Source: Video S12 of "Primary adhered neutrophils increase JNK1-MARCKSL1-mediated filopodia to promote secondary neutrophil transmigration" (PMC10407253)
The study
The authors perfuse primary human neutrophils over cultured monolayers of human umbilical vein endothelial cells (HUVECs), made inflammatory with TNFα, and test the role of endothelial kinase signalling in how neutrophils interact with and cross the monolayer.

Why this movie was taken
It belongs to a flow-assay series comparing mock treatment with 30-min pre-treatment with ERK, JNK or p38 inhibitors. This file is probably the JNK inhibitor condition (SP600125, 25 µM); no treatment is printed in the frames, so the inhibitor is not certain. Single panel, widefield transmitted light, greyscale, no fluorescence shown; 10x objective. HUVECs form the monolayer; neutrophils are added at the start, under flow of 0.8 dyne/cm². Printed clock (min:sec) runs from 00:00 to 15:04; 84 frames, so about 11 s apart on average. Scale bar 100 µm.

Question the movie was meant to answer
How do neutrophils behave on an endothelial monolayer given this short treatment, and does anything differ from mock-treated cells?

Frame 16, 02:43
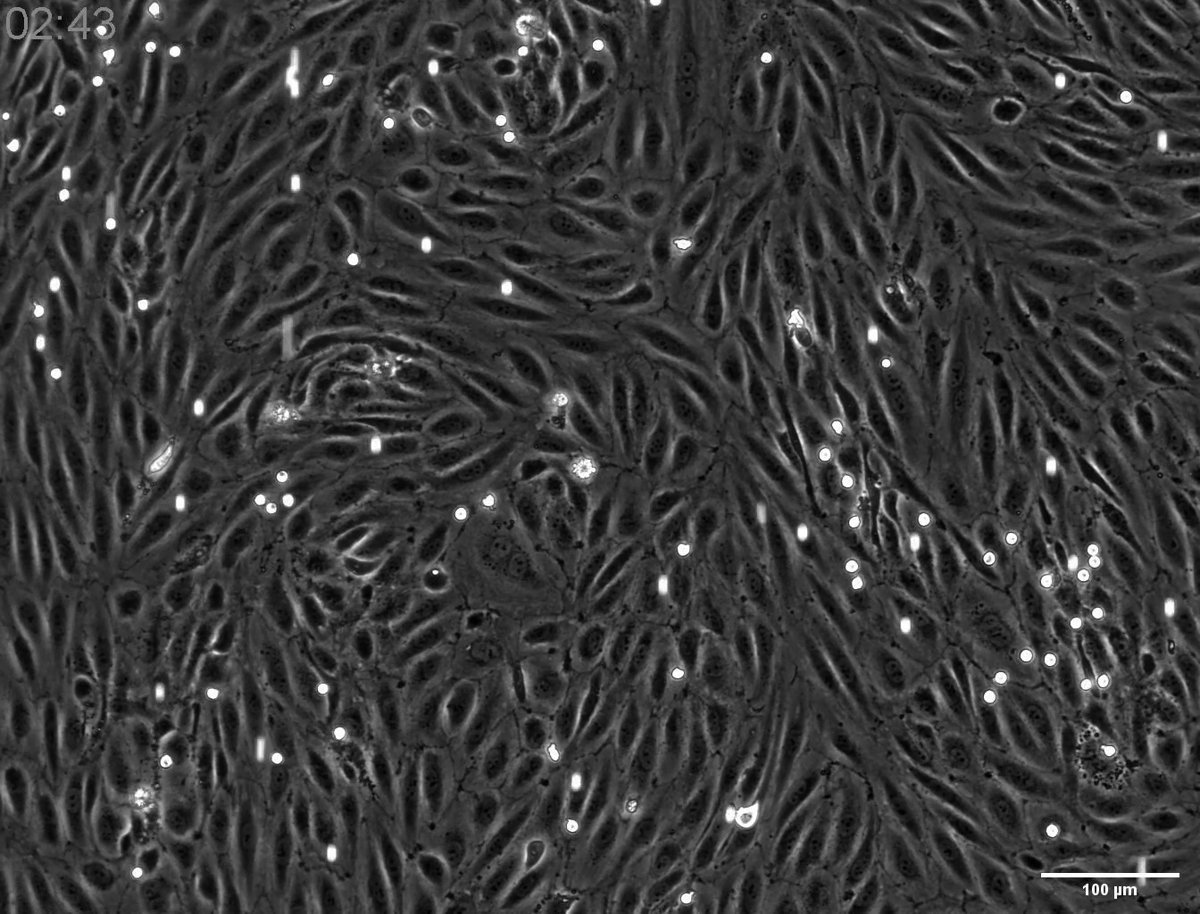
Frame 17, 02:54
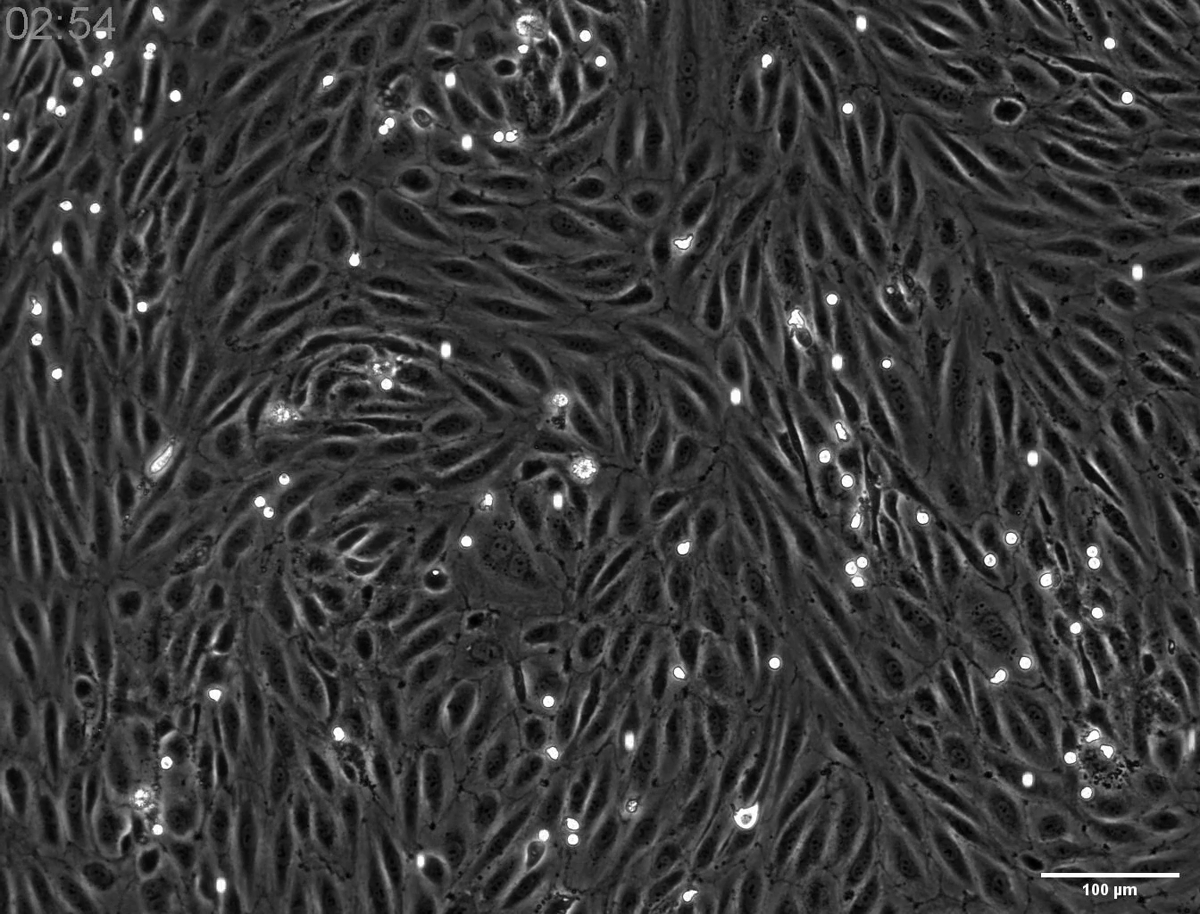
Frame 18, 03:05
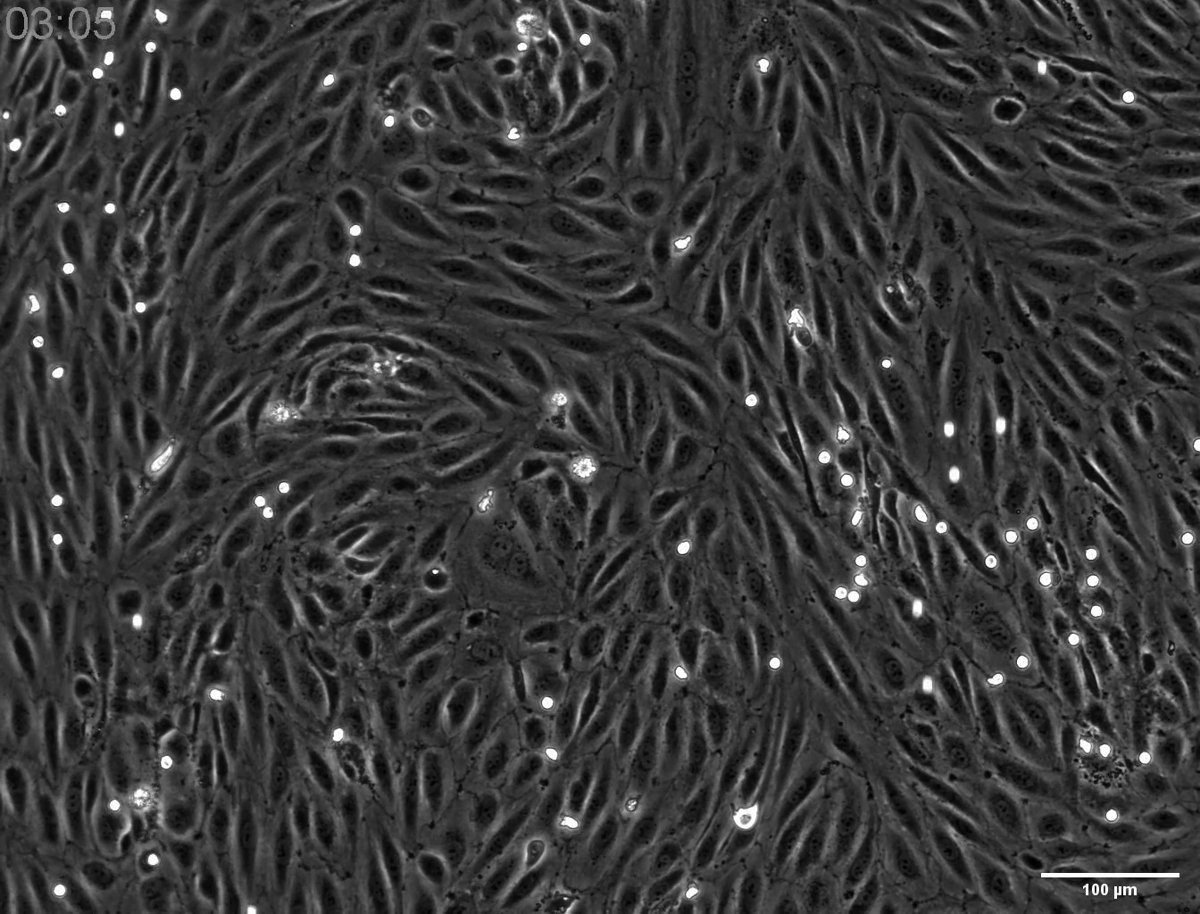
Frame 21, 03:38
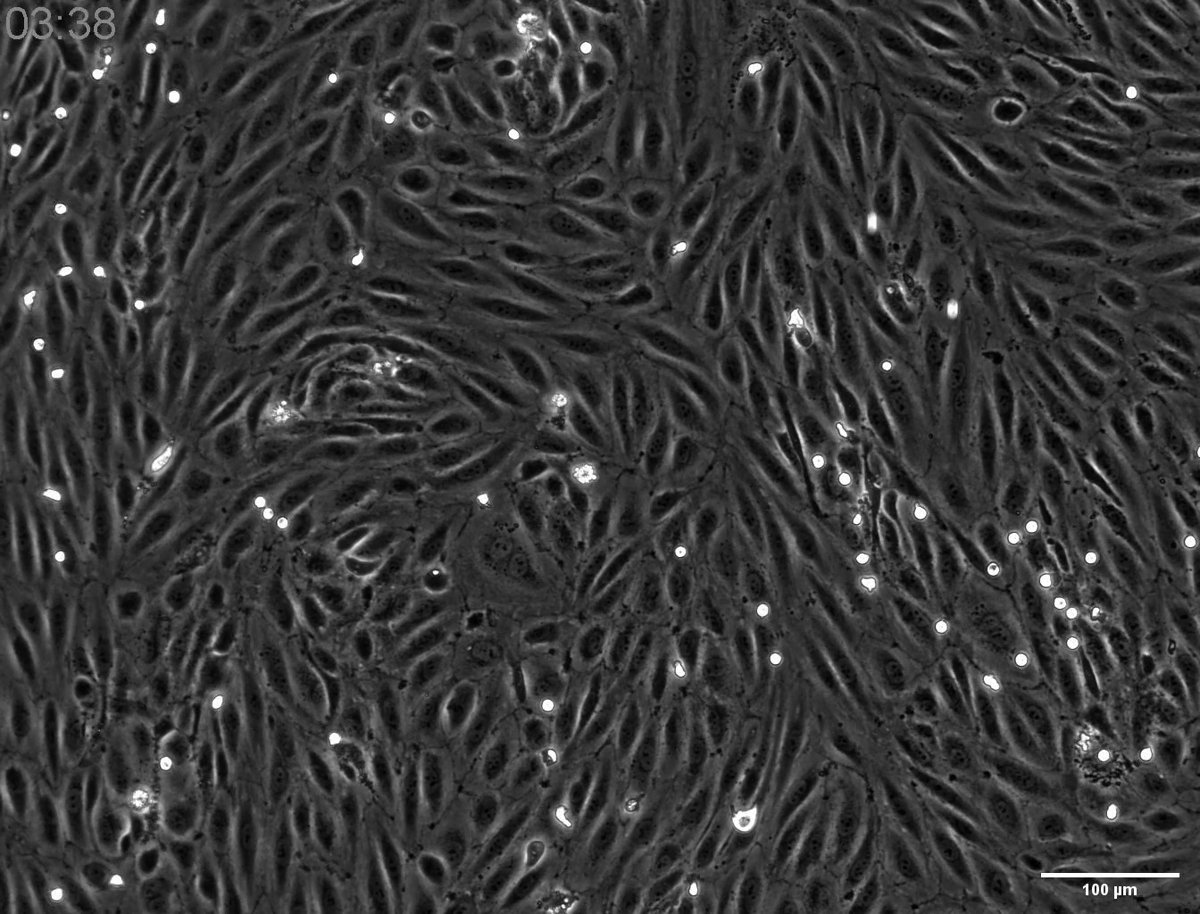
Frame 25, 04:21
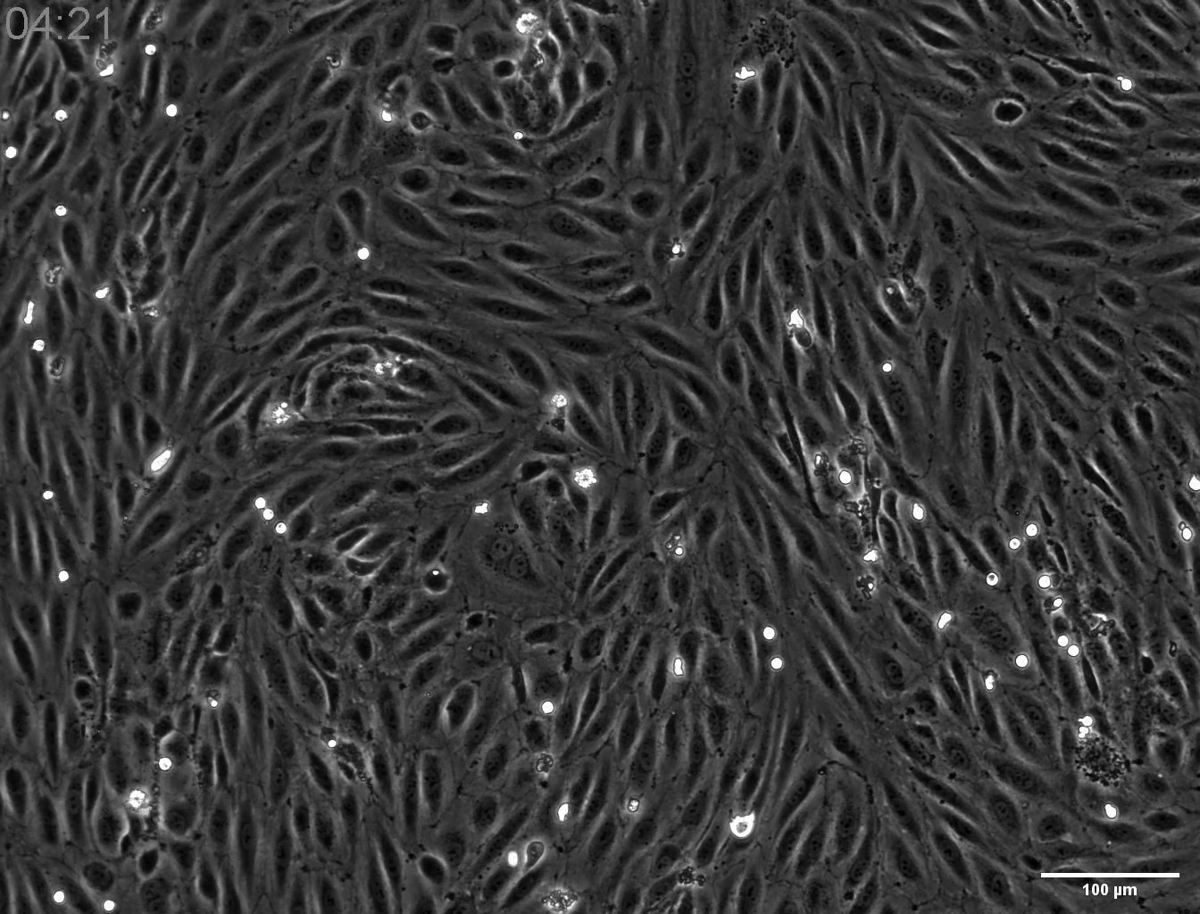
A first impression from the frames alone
A round neutrophil with a dark spot creeps about 90-100 µm downstream in twelve minutes without polarising. The cell is recognisable from about 02:43 to 15:04 by its dark spot and drifts almost straight along the flow, averaging near 0.13 µm/s (estimated from the sheets). That is far below usual rolling and close to crawling speed, yet no leading end is evident. It could be slow bond slippage, creep of membrane tethers, or a damaged or different leukocyte. The spot is a natural marker: it should circulate if the cell rolls and stay put if it slides. This would be a third state beside firm arrest and rolling.

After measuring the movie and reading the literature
A seemingly creeping white cell is slowly rolling
One round white blood cell that seems to slide slowly along the vessel-lining cells is most likely turning over like a wheel: its dark internal spot swings back and forth about once every 36 µm travelled, so this looks like very slow rolling rather than a new kind of sliding.

What could not be tested comes first. The view is from above, so full turning and rocking cannot be separated completely; cell type, viability, tethers and adhesion molecules are not visible; and the rotation claim rests on 1 cell with about 2.6 cycles.

The observation holds. A round white blood cell, about 8.6 µm across, lands in frames 14-15 and moves 96.8 µm along the flow and 3.7 µm across it, at a mean 0.131 µm/s. The endothelium beneath shifts only about 1.4 px against the cell's 134 px, and the cell is followed in every frame, so neither drift nor swapped identity explains it.

The interpretation does not hold. The reader proposed a third state besides arrest and rolling and offered a test: the dark spot should circulate if the cell rolls and stay put if it slides. It circulates. It swings about 1.6 µm either side of the cell centre and crosses it 6 times. The 4 same-direction intervals are 34.5-39.6 µm in distance although 16-36 frames in time. Distance explains 80% of spot position, time 31%; 4 of 1000 shuffled motions did as well. The 36 µm cycle is 1.05-1.33 times the circumference, depending on where the edge is set. This fits rolling with little or moderate slip (about 80%).

Some measurements weaken it. Among 10 objects that hardly moved, 8 had no centre crossing but 2 did, and several spots wobbled by 0.8-1.9 µm. So crossings alone are not proof; the regular distance cycle is.

Drift is not specific to this treatment. Round objects moved more than 20 µm downstream in the mock, ERK and p38 movies too (6/31, 21/56, 8/47 tracks; 4/23 here), none that far upstream. Rotation of these is not shown: of 10 drifting tracks with a usable spot only 4, including this cell, gave a cycle of 30-36 µm, and the others did not. I claim rolling for this cell only.

In the passages read, the source paper mentions leukocyte rolling only in its introduction. Its Fig 4 plots crawling speeds mostly of 0.1-0.2 µm/s, a range in which this roller would be hidden; whether it was counted is unknown. Rotation tracking by internal markers is published (PMC5349612), and slow rolling near 1 µm/s is well known (PMC5098908). What remains is one slower, longer case of a known behaviour, with a practical caution: low speed alone does not make a cell adherent or crawling. What holds it back, and what cell it is, remain untested.

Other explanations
1. Sliding or tether creep with no rotation (about 4%). For: low speed, pauses. Against: spot position follows distance. Tethers may still slow a rolling cell; not resolvable at 10x.
2. Crawling with the nucleus or vacuole shifting inside (about 8%). For: 0.13 µm/s is within the plotted crawling range; spots wobble in some still cells. Against: no front, 3.7 µm sideways in 97 µm, round outline, spot locked to distance; evident crawlers nearby are irregular.
3. Rocking while being dragged (about 7%). For: looks the same from above; only 4 intervals; 4 of 1000 shuffles fit as well. Against: intervals cluster at 34-40 µm, close to a circumference.
4. Stage or endothelial drift, or identity swap (<1%). Against: checks.
5. Cell identity, compatible with rolling: unactivated neutrophil, eosinophil, lymphocyte or damaged cell; the movie cannot tell. The Percoll pellet plus red-cell lysis would not remove eosinophils (method; inference). In the Fig 4A ERK-inhibitor inset several phase-bright round cells have no obvious match in the neutrophil channel, only a hint at that resolution.

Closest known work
Nearest, opened: PMC5349612, label-free rotation tracking of rolling HL-60 cells on P-selectin. Same: internal spots repeat once per rolling cycle, speed uneven round the circumference. Differs: cell line, coated glass, dark-field, about 30 s. Left as new: only a single minutes-long roll at 0.13 µm/s on an endothelial monolayer.
PMC5098908 (opened): neutrophil slow rolling on E-selectin/ICAM-1, 1.55 µm/s, 0.84 µm/s with CD95L. Same kind of behaviour; mouse blood, coated chambers, about 6-12 times faster.
PMC8280113 (opened): slow, stable rolling of leukemic cells on E-selectin with tethers and slings at 1-8 dyne/cm²; no rotation marker in the passages read.
PMC9692129 (opened): beta2 integrins slow selectin rolling of human neutrophils; background only.
PMC9719218 (opened): neutrophil rolling velocity rises with shear; no sub-µm/s rolling in the passages read.
PMC4411303, PMC4928115: abstracts only. No open paper on about 0.1 µm/s rolling on TNF-treated HUVEC found in seven searches; older non-open literature not reachable.

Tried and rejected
Drift, endothelial creep and identity swap. Treatment-specific effect: drift also occurs in the mock, ERK and p38 movies. Time-based oscillation: poorer fit (31% vs 80%).
Population rotation test: failed to support a general claim. Of 10 tracks that moved more than 15 µm and had a measurable spot, all 10 had at least one centre crossing, but only 4 had a best-fit distance cycle of 30-36 µm (this cell 33; others 30, 31, 34). Three hit the 20 µm lower limit, two the 59 µm upper limit and one gave 46 µm; R² ranged from 0.06 to 0.99, easily overfitted on tracks of about one turn. One of the four (p38/ERK series k26) ends near the burned-in scale bar, and two mock tracks have irregular outlines, so may be crawlers or damaged cells. Most drifting cells are saturated white with no spot.
Automatic linking broke the flagged track at frame 53; the dedicated track of a check was used. Turning versus rocking could not be settled by spot contrast.

